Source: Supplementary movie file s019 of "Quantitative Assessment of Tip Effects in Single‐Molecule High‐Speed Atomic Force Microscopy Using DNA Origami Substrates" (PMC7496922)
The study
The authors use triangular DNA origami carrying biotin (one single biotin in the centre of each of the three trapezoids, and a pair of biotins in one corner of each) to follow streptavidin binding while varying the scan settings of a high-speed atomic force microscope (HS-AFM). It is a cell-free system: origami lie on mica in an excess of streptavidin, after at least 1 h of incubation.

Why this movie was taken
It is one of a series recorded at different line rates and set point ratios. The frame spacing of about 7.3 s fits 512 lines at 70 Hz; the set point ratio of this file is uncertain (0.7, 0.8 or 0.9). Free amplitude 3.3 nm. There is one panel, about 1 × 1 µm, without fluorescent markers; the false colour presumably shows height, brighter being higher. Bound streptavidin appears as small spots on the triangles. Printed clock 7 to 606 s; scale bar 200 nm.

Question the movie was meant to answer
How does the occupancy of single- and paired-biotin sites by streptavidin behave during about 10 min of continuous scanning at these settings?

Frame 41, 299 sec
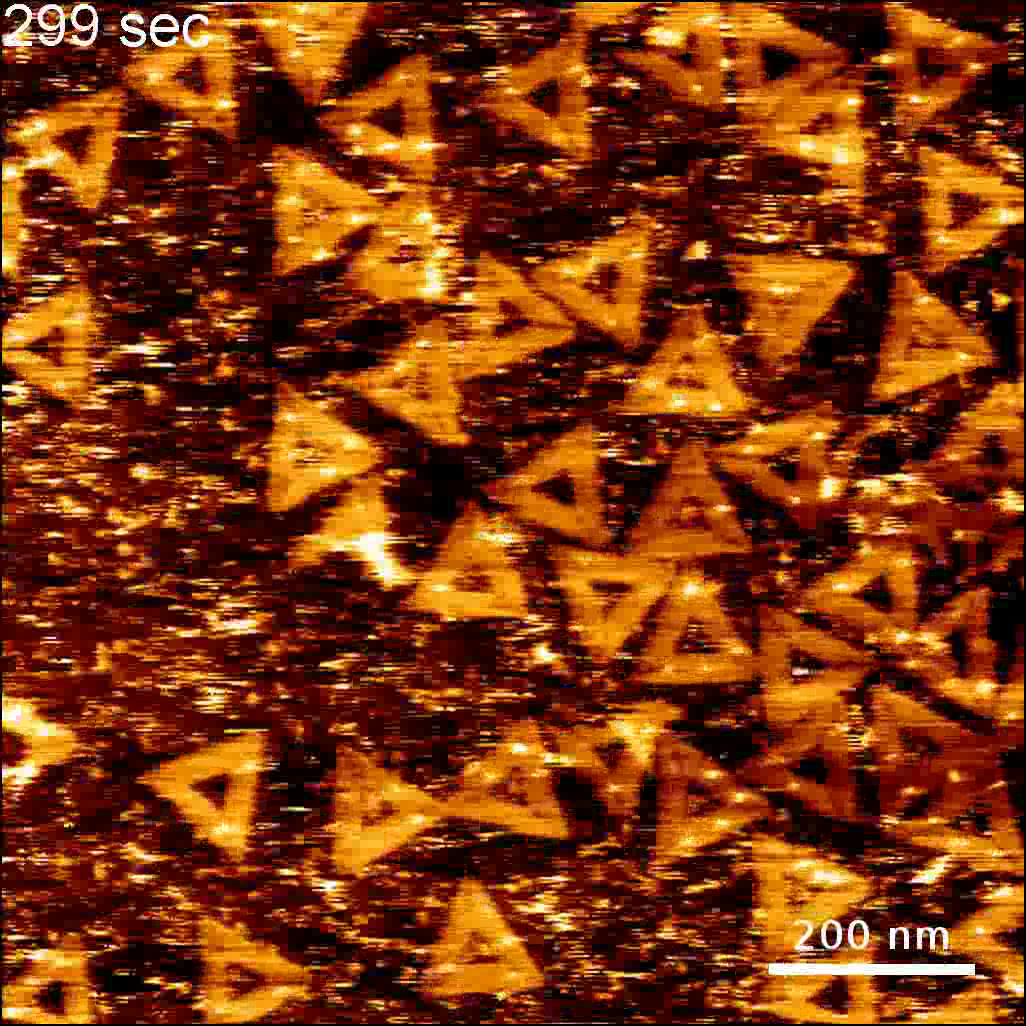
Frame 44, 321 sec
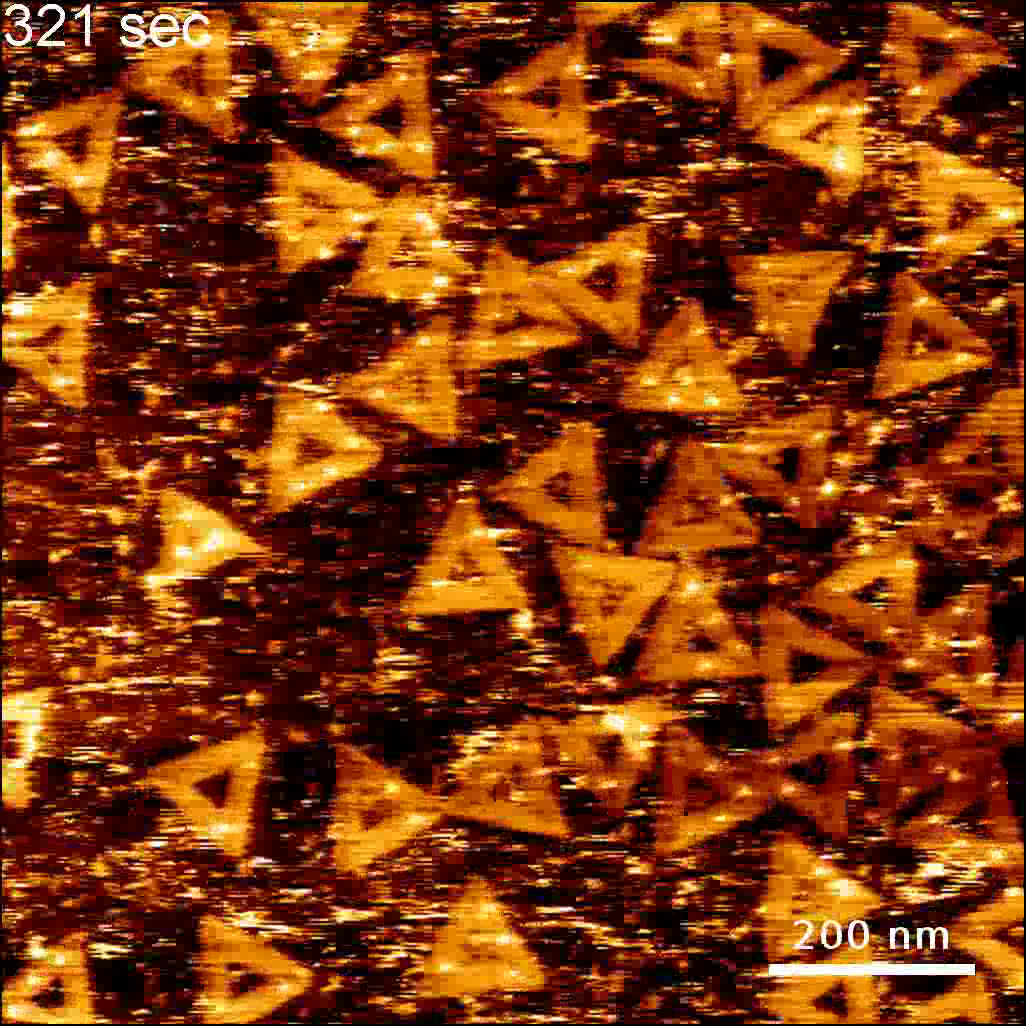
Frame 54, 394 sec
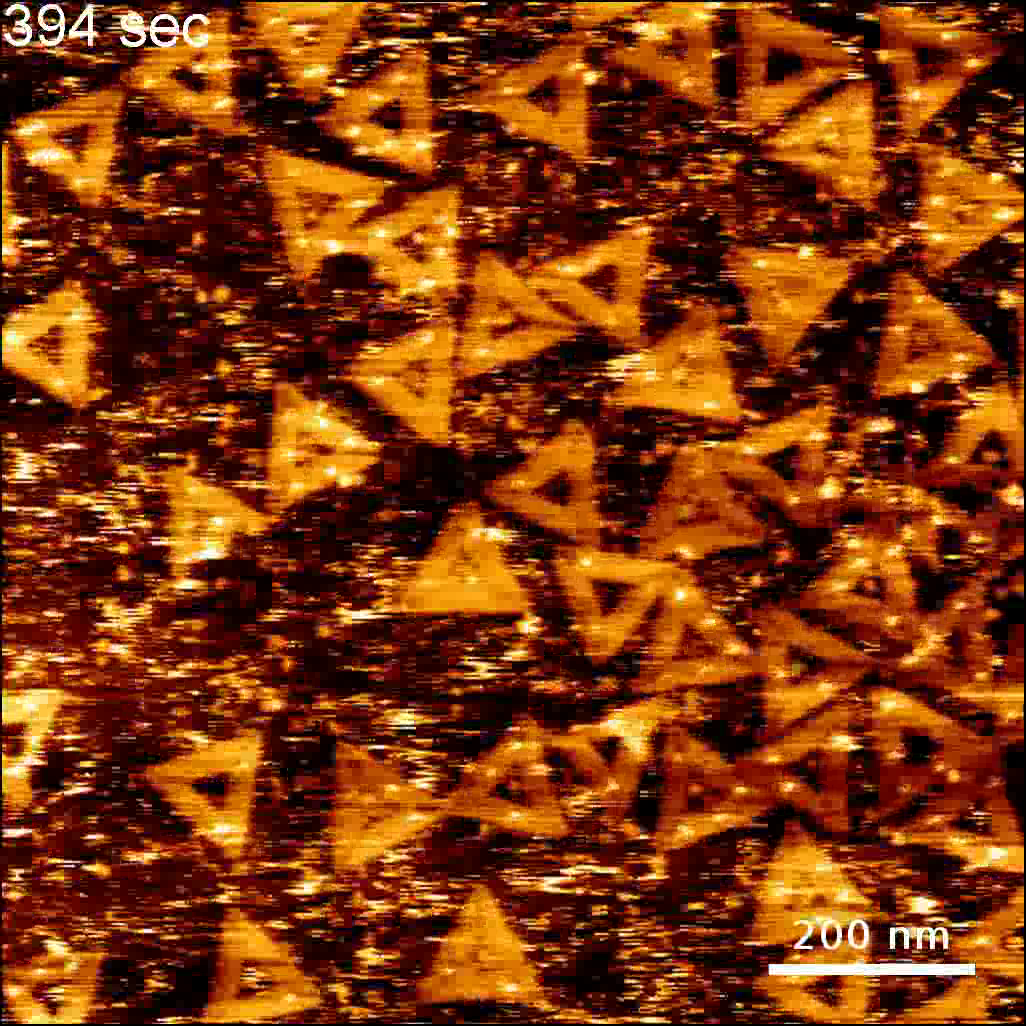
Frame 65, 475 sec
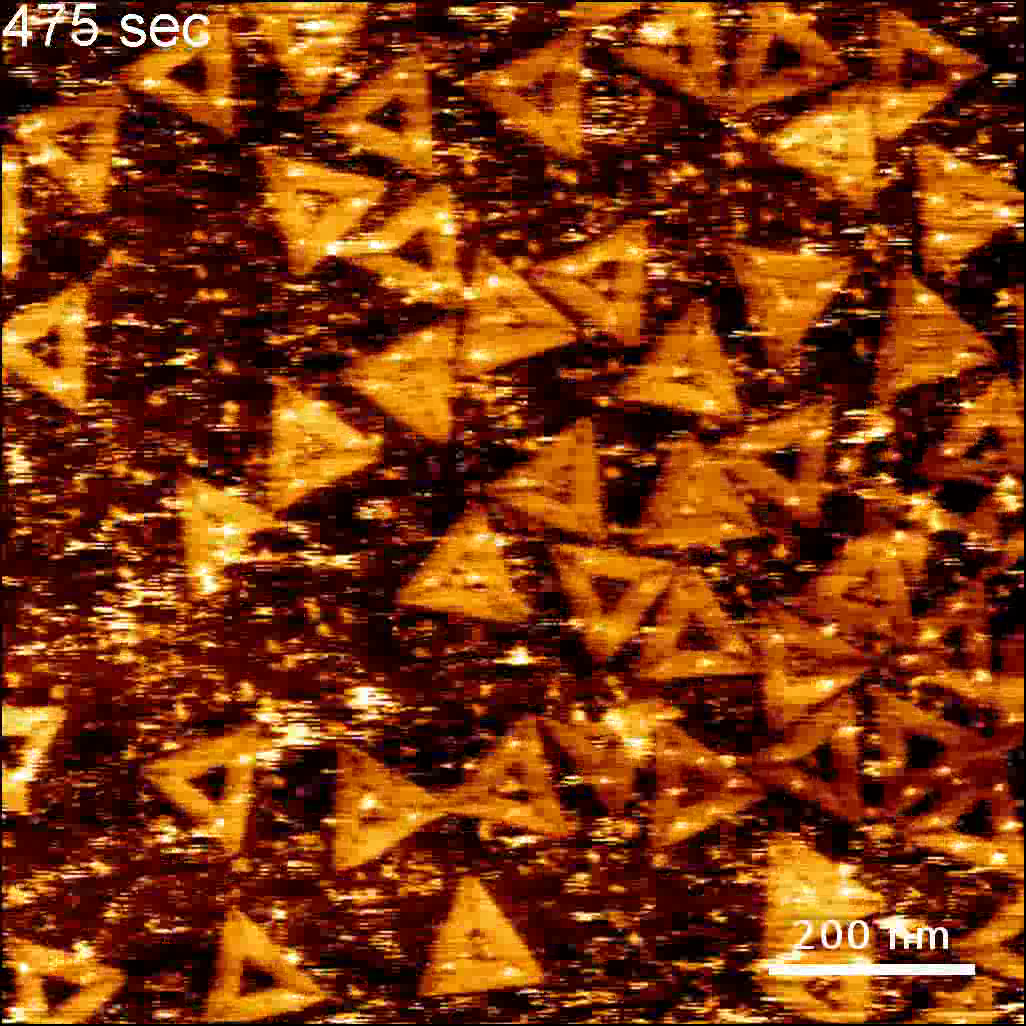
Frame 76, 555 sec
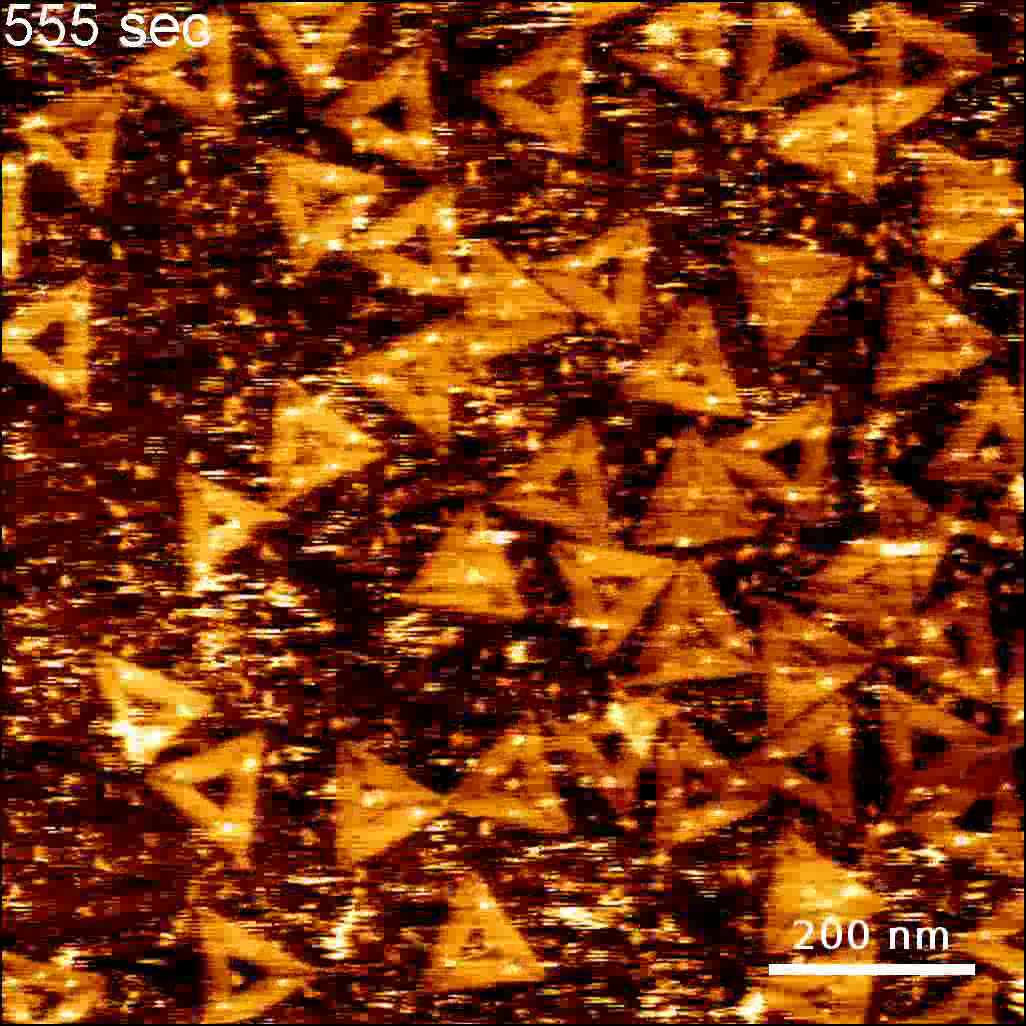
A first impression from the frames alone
Both scaffold hops happen while the tip is on the hopping origami, and both go mainly along the fast-scan axis, in opposite senses. In the 314 s pass the folded origami is cut through its own body at one scan line, with its remainder at the new site ending at the same level. The notes record the same for the left-edge origami at 540 s. An origami spans only about an eighth of the slow-scan range, so a hop at a random moment would rarely cut the hopping object itself, and two such cuts in two hops would be unlikely. The old-site part lies below the cut both times, which fits one upward slow-scan direction. The folded origami moves mostly toward the left edge and the other mostly away from it, both roughly along the lines. Inference: the tip drags scaffolds sideways, perhaps in trace one time and retrace the other. This is stronger evidence for tip driving than the match of the two cut ends alone. Only two events are available.

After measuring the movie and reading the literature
Scanning tip probably throws DNA triangles sideways
Two DNA triangles each jumped about 140 to 170 nanometres sideways within a few scan lines, while the microscope tip was crossing them, so the tip probably moved them, though nobody has tested what happens without scanning.

What could not be tested comes first. There is no scan-free control, no trace/retrace pair and no raw scan direction, so that the tip causes these hops is an inference.

DNA origami triangles on mica are meant to be fixed stages for watching streptavidin. In this movie, which the end image of Fig S1 identifies as the 70 Hz, set point 0.7 series, two of them change place, and in 2 of 2 cases the image of the hopping origami itself is cut. In frame 43 the folded origami appears as a lower remnant at its old place and an upper part at its new place, both ending at about row 263. In frame 74 the left-edge origami is exchanged between rows 363 and 364, about 14 ms. The moves are about 170 nm left and about 137 nm right, with at most about 16 nm across the lines. Neighbours stay in place and drift is small.

A triangle fills about an eighth of the slow scan, so chance would cut both hops about 1-2% of the time. In s018, frame 65 shows a third cut hop, but an origami in frames 19-22 moves mostly across the lines without a clean cut. Three of four would still be about 1% by chance, a post hoc estimate on very few events. I put tip-triggered displacement at about 75% for the two hops in this movie, and claim nothing for other origami.

Several results went against the stronger reading. None of nine turns tested shows a clear cut; most look whole before and after, which partly meets the first reader's own refuting condition. My cut score does not separate even the known hops from control regions, and an automatic finder returned nearly as many reversed cuts; the cuts therefore rest on the pictures and row profiles. For frame 43 the two polarities score almost equally in one box. The slow-scan direction is read from the cuts themselves, since the turnaround test was uninformative. Opposite senses mean little, because an origami at the edge can be seen hopping only inward, and cuts at one level favour sideways moves. Carrying by the tip, freeing by the tip, and the stroke responsible remain open.

The text, captions and viewed figures do not report scaffold motion; the plots of Figs 2, 3, 5 and S4-S9 were checked by caption only. The paper does propose lateral tip forces, and a later paper of the group calls weakly held origami open to manipulation. This is a timed case of a known nuisance, useful as a quality check.

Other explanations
Spontaneous thermal hop that happened to fall while the tip was on the object: about 17%. For: turns of both objects mostly leave whole images and s018 frames 19-22 show an uncut move, so some motion may occur off-tip; both objects are loosely held beside free mica. Against: 2 of 2 cut, and motion along the lines.
Tip frees the object, then free diffusion and re-adsorption: a variant of the best explanation, not separable here. Axis alignment disfavours it only weakly, since seeing both cut ends at one level requires the two sites to share rows, which favours sideways hops. The left-edge origami could be seen hopping only to the right, so 'opposite senses' has little weight.
Two different objects (one lost, one landing): about 6%. Similar size and brightness and simultaneity within a few lines argue against it.
Spliced frame or drift: about 2%. Neighbours stay in place; total drift 5 rows and 16 columns.
Trace one time, retrace the other: cannot be tested; only one scan-direction image is released.

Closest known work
Nearest: PMC7496922 (source, opened): same data; lateral tip force proposed for protein removal. Left as new: the two timed, within-frame-cut scaffold hops.
PMC8399889 (same group, opened at passages): high mobility of origami at insufficient Mg2+ makes them 'susceptible to post-adsorption manipulation'; same kind of susceptibility, no timed event in the passages read.
PMC3045926 (opened at passages): model of particles pushed by a tapping tip; dense lines push particles perpendicular to the fast axis, which differs from the along-line hops here.
PMC12058615 (opened at passages): origami lattices under HS-AFM; scanning has only a minor influence on lattice order.
PMC10077026 (opened at passages): only-trace imaging reduces invasiveness; background for why the stroke would matter.
Searches gave no report of timed origami hops by title and opening; a limited search.

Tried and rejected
Turnaround test for scan direction: no parity effect at top and bottom rows, but the within-frame control falls from 0.60 at lag 1 to 0.04 at lag 8, so a short dead time would hide a turnaround: uninformative.
Automated cut finder over five movies: not specific. Main 13 cuts of the expected polarity and 9 reversed; s018 13 and 9; s016 8 and 16; s021 2 and 0; s012 50 and 38, many of them small streaks. In main only frame 43 exceeds E 100 (two entries); frame 74 was not returned, probably because its object moved again. Not used as evidence.
Cut-gain score in fixed boxes: controls reach 0.27-0.40 in the expected and 0.27-0.35 in the reversed direction, as high as the known hops, so it cannot prove or exclude cuts.
s018 frames 20 and 21: gains 0.01 and 0.12, not accepted as cuts and counted against. s021 frame 4: gain 0.27 at row 266, on streaks; left out.

